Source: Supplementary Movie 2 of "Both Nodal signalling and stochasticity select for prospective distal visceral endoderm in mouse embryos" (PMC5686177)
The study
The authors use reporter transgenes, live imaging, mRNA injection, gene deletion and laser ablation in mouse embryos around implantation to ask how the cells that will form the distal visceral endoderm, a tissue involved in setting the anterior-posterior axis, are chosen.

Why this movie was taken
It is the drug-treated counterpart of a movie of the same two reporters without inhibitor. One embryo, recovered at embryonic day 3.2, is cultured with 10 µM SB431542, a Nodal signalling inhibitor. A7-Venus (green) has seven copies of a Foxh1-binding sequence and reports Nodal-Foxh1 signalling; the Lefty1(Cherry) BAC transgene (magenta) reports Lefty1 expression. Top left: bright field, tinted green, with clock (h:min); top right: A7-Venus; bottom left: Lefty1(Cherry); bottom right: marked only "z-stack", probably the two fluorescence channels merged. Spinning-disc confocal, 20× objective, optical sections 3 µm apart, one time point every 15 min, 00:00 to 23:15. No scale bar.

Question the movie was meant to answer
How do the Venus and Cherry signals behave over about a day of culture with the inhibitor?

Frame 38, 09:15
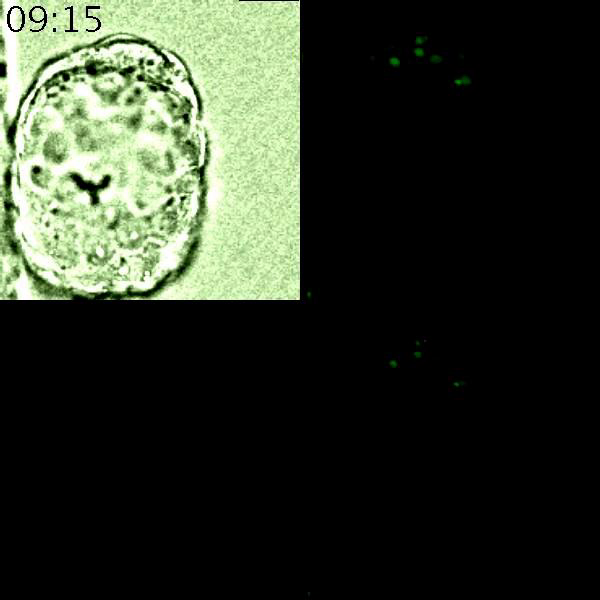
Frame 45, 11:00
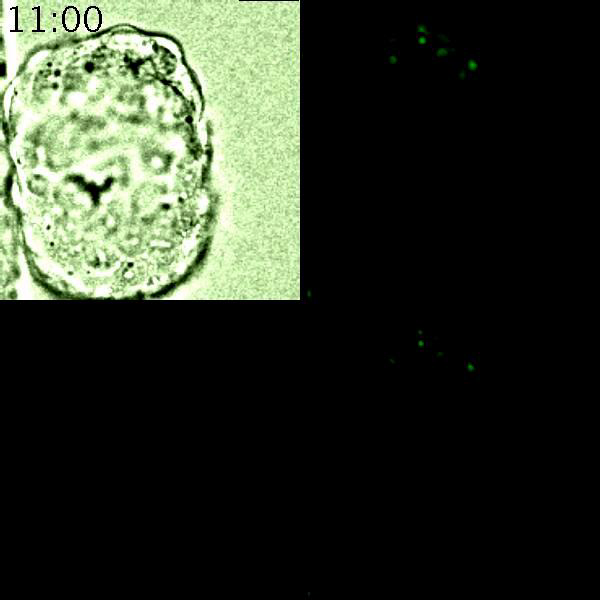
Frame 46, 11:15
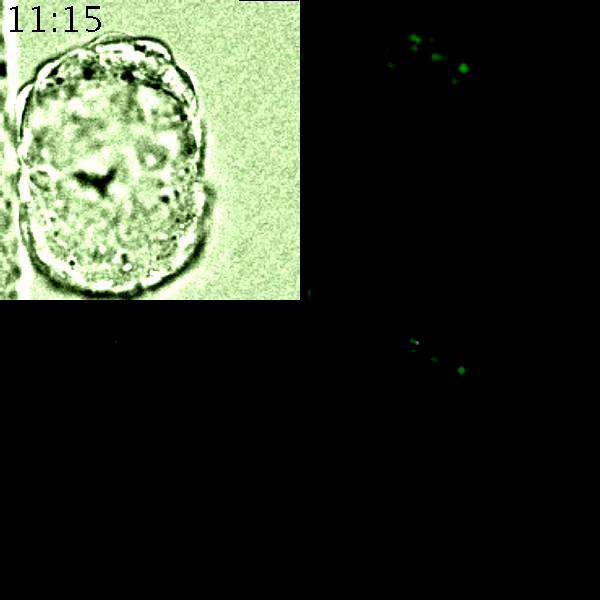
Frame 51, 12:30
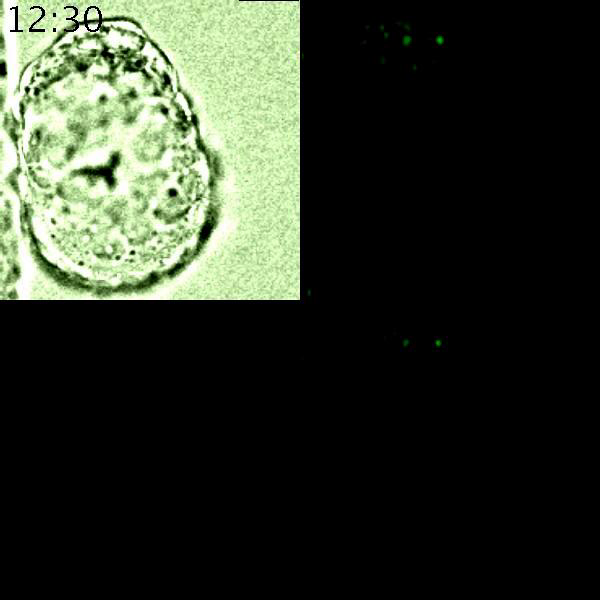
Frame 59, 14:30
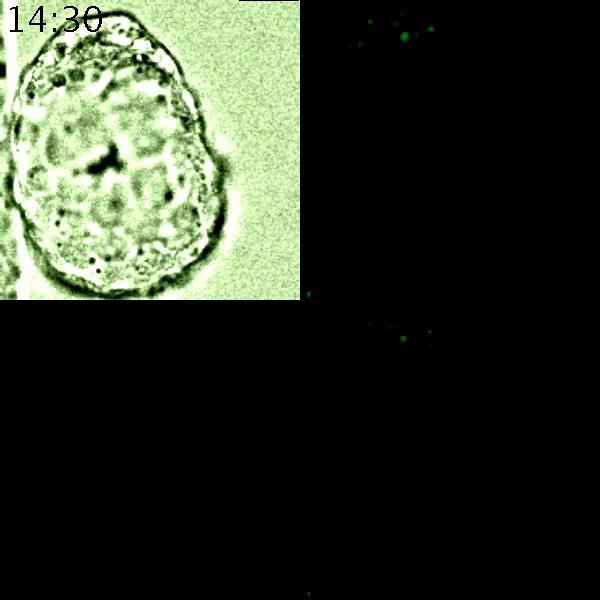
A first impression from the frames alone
The collapse may begin close to where a trophectoderm cell appeared to divide or round out hours earlier. Seen: a rounded wall cell is replaced by two bodies at 09:00-09:15. Small ring-like bodies with pale borders stay in that stretch of wall through about 13:45. At 15:30-16:00 a lens-shaped profile and then irregular clear gaps open close by, perhaps slightly nearer the inner cell mass. At 16:15 the wall there is notched, a small body lies just outside, and the embryo has collapsed. The notch is closed by 16:30. Established: blastocysts leak and contract when trophectoderm junctions open, sometimes around cell division. Inference: a poorly integrated daughter cell or an extruding cell could leave a weak spot that opens up to 45 min before failure. The notes describe the division and the leak separately and do not link them. Tilt between the two events makes exact correspondence uncertain.

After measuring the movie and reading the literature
Embryo wall changes locally shortly before it collapses
In the one collapse filmed, in one drug-treated mouse embryo, a stretch of outer wall changed visibly for about half an hour before the fluid-filled embryo shrank; a cell had apparently divided near there seven hours earlier, but nothing shows that the division caused the leak.

What counts against the claim comes first. It says that a wall weakened by a cell division gave way seven hours later. That needs the leak located, both daughters followed to it, and many collapses. There is one embryo, one collapse, one bright-field plane and no dye, so none of this can be done here.

A blastocyst is a bag of fluid held closed by the trophectoderm. This embryo, grown in a Nodal inhibitor, swelled for sixteen hours, shrank between two frames and swelled again. Most of the first reader's pictures are there. On the left flank a large grey body at 08:15-08:45 is cleft at 09:00 and is two bodies at 09:15. The lower one can be followed to 16:00; for the upper one, forward and backward tracks disagree. From 15:30 a dark arc appears about 30 px away, towards the inner cell mass. By 16:00 there is a small dark-rimmed body and the wall above it is in flecks. At 16:15 the outline is notched with a small body outside; at 16:30 it is whole. Width times height fell by roughly 45%.

I compared 14 patches round the perimeter from frame to frame. On the last two steps the lens patch was the least self-similar (0.45, 0.44), having been 0.72-0.92 before 14:30. Seven other patches dipped once or so to 0.44-0.58 earlier, so only the repeated fall is unusual, and the patch was placed knowing where to look. A precursor on this flank is therefore reasonably, not firmly, supported; that it is the leak is inferred.

The division link is weaker. A landmark shifts about 30 px relative to the tracked ring between the events, as much as the ring-to-lens distance. Ring-like bodies are common. Of the two division-like events I noted, the second, at 15:00-15:45, was just before collapse, yet the wall there did not fail. A cell leaving at 15:30, a fold passing through focus, or stress from the abutting neighbour explain the images as well.

None of three other movies has a comparable collapse; Movie 3, without inhibitor, shows buckling and a small outside body. The paper shows only 0:00 and 23:15 (Fig. 2d), and the passages read do not mention collapse. Collapse itself is well known and its mechanism called unclear. The nearest paper reports a sodium rise before one mouse collapse. What is left is modest: in this one embryo, one flank changes before the collapse.

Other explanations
1) A cell rounding, dying or being extruded at 15:30-16:00, independent of the 09:00 split. For: the lens becomes a grey dark-rimmed body, then a small body lies outside. Against: the two bodies cannot be identified as the same, and the outside one is in a single frame. About 25%.
2) A fold, or tilt through one focal plane, makes the lens while the leak is elsewhere. For: drift and turning at f59-65, and other patches dip at f58-62. Against: the last two steps are strongest on this flank, and the notch is there. About 30%.
3) Contact with the neighbouring object stresses or tears the wall. For: the expanded embryo abuts it here and retracts at 16:15; the small body lies in the gap. Against: long contact without collapse. My gap measure was uninformative. About 20% as a contributor.
4) Inhibitor effect. Untestable: one treated embryo; untreated movies are shorter.
5) Splice or display artefact. The neighbour edge stays in place across f65-66 and the Y landmark is found again (NCC 0.89). Under 5%.
These rivals overlap and do not sum to one.

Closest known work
Nearest: PMC12043133 (opened by passages): live mouse blastocysts with collapses, and a transient trophectoderm Na+ rise just before collapse in one embryo. Same: a trophectoderm change precedes collapse. Differs: ionic, no leak site or division history. Left as new here: only the place of a visible wall change before one collapse.
PMC10546075 (opened by passages): meta-analysis of human blastocyst collapse; mechanism called unclear; cites Togashi 2015 for compromised trophectoderm. Differs: no site, no lineage.
PMC11744050 (opened by passages): barrier leak at mitotic MDCK cells. Differs: leak during mitosis, not hours later; not embryo.
PMC8034978 (opened by passages): persistent cytokinetic bridges torn open in zebrafish Rab25 mutants. Same: late consequence of division. Differs: mutant, no fluid leak.
PMC6912163 (opened by passages): lumen expansion in mouse blastocysts; nothing on division-linked collapse in the passages read.
PMC6993169 (abstract only): defines collapse as >50% volume loss.
Leads from memory, not found by search: Chan et al. 2019; Leonavicius et al. 2018 (mitosis, junctions and collapse).

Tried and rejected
Whole-embryo threshold segmentation merged with the neighbour, areas discarded. Radial outlines used only as a rough check. Upper-daughter track failed the forward/backward test; lower ring lost at f66, NCC 0.41. Neighbour-gap measure did not change even across the visible collapse, so counts for nothing. Lowest step correlations in other movies 0.81, 0.61 and 0.56, against -0.02 in the main movie; the 0.56 step in Movie 4 (f47-48) was not viewed directly, but sampled f45 and f49 look the same size.

